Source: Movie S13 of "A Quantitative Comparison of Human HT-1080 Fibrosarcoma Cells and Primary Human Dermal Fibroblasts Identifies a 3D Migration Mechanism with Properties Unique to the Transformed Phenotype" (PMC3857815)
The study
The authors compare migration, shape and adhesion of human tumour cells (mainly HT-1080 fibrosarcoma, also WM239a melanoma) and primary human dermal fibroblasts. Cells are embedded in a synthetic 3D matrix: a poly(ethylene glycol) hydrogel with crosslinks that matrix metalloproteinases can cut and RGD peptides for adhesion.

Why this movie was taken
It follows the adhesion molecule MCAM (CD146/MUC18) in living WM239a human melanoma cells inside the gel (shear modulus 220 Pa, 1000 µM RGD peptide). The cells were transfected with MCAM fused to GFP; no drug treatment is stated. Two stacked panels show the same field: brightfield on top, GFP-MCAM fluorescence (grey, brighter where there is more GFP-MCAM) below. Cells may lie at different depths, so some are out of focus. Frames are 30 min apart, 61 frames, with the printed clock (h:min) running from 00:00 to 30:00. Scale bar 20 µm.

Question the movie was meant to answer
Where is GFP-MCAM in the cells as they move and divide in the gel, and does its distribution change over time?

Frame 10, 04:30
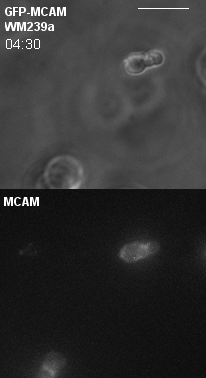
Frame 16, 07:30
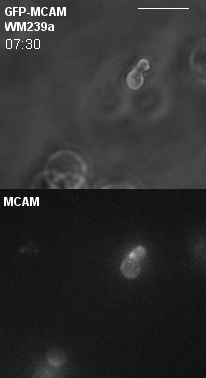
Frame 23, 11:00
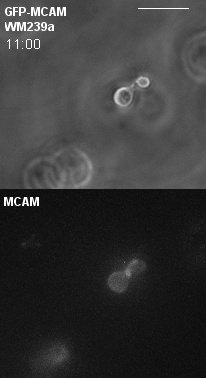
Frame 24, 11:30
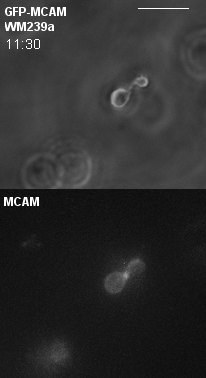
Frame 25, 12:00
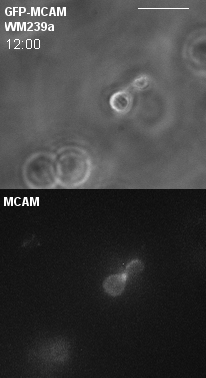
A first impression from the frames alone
Protracted, reversible and unequal pinching that ends in two motile bodies. Seen: the cell pinches at 04:30, relaxes at 05:00, re-pinches, thins to a tether by 11:00, broadens to a stalk at 14:30, narrows again by 17:00-17:30 and parts by 18:30. Established knowledge: an ordinary late intercellular bridge does not broadly reopen before abscission, although failed cytokinesis can regress. Inference: this may be autotomy of a trapped tail giving a living fragment, or a stalled division followed by a second furrow. Tumour cells self-fragmenting while remaining motile in a matrix would be notable.

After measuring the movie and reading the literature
Slow, unequal division of one melanoma cell
In this single recording, one melanoma cell in a soft gel pinches into a larger and a smaller body that stay joined for about 13 hours before moving apart; this fits a slow, lopsided cell division better than a cell shedding its tail, and the apparent reopening of the neck is mostly a change of focus.

What cannot be tested comes first: the movie has no nuclear label, so mitosis, and a nucleus in either body, are not shown. Everything below is one cell in one movie.

One rounded melanoma cell becomes two bodies. Its polar spot of MCAM spreads over the surface (frames 7-9), a constriction appears at 04:30, and MCAM gathers there as a bright band. A dividing cell of the same line in the paper shows the same order (Fig S9A), and the legend calls this movie cell division with migrating daughters.

The first reader saw the neck pinch, relax, thin, swell to a stalk and narrow again. Fluorescence does not support a broad reopening. The narrowest GFP width is 2.5-3.0 um in every frame from 24 to 38, and within 2 um of the MCAM spot it stays 2.5-3.5 um from frame 20 to 36. The brightfield swelling begins at frame 27, after two blurred frames, when the outline turns to a bright halo round a dark interior; a noisy ring measurement changes with it. That points to refocusing. Not everything is focus: farther along, the smaller side widens to 4-6 um at frames 27-35 and the pair lengthens from about 17 to 21 um. The optical floor is about 2.5 um, so a thin bridge could change unseen. The 05:00 relaxation is slight (4.4 to 4.7 um).

Two features stand. The bodies are unequal from the first furrow (about 7.5 vs 5.4 um wide); the small one ends with 14-19% of the GFP signal, which measures membrane, not volume. And they stay joined for about 13.5 h, while 2 of 2 other divisions in the same gel, of other cell types, part in about 2-3 h. The passages read in the paper mention neither. Known relatives exist: delayed, unequal division under confinement (PMC3382600), long-lived bridges broken by movement (PMC6702736), and tension delaying abscission (PMC9730121). The cause here is untested.

Is the small body a severed tail? The paper reports motile anucleate HT-1080 fragments, one shown by nuclear stain in S17, so the idea is not new. That example splits along a forked protrusion without rounding. Here MCAM polarity is lost, a band crosses the cell, and 2 of 2 products keep an MCAM spot at the cut face. Division is the better reading, at about 0.82, with a fragment at about 0.12. The inequality and the nearly equal lobes in Fig S9A count against it. More WM239a divisions with a nuclear label would settle it.

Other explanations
1) Tail autotomy / anucleate motile fragment: about 0.12. For: unequal size; the paper shows such fragments in HT-1080, with DAPI in the S17 case. Against: that case splits along a forked migrating protrusion without rounding, whereas here a round cell loses MCAM polarity and forms a band across itself. Not excluded: no nucleus has been shown in the small body.
2) Failed cytokinesis that regresses, then a second furrow: about 0.04. For: BF stalk at 13:00-16:30 and wider GFP at 3-6 um from the spot. Against: GFP within 2 um of the spot never widens beyond 3.5 um and the spot stays by the large body. The 2.5 um floor leaves a small partial widening possible.
3) Two cells overlapping in depth: about 0.02. Against: one round body beforehand and roughly similar total GFP.
4) Focus change: accounts for most of the reopening, not for the two final bodies.

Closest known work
Nearest: PMC3857815 (source, opened): the same event, presented as division; duration and inequality not mentioned in passages read.
PMC3382600 (opened, passages): HeLa under stiff flat confinement show delayed mitosis, unequal daughters, and re-fusion after division. Same: delay and inequality under confinement. Differs: nuclei followed, often more than two daughters, not a soft degradable gel.
PMC6702736 (opened, passages): detached fibroblasts keep a septin-stabilised bridge for over 40 h and then part by traction; a few regress. Same: long bridge ended by movement. Differs: cell type, suspension then 2D.
PMC9730121 (review, opened, passages): bridge tension, linked to fast daughter migration, delays abscission in HeLa.
PMC5823655: abstract only. Yount 2007 (glioma microplasts): known only through the source paper, not opened.
Left as new: only one unquantified-in-print example of a long, unequal WM239a division in this gel.

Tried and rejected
Low-threshold GFP segmentation merged haze with the cell, so it was not used for sizes. Tighter masks miss or under-fill the small body in many frames (21-39, 41, 49-61), so only frames 40 and 42-48 were used. BF ring radii for the small body jumped between 2.0 and 3.9 um with focus, so no BF size ratio is claimed. BF line profiles change polarity with focus and fixed-threshold GFP widths were dominated by haze. The automatic neck finder chose different positions along the neck in some frames, which is why a check was run at fixed distances. Literature searches gave no closer match.

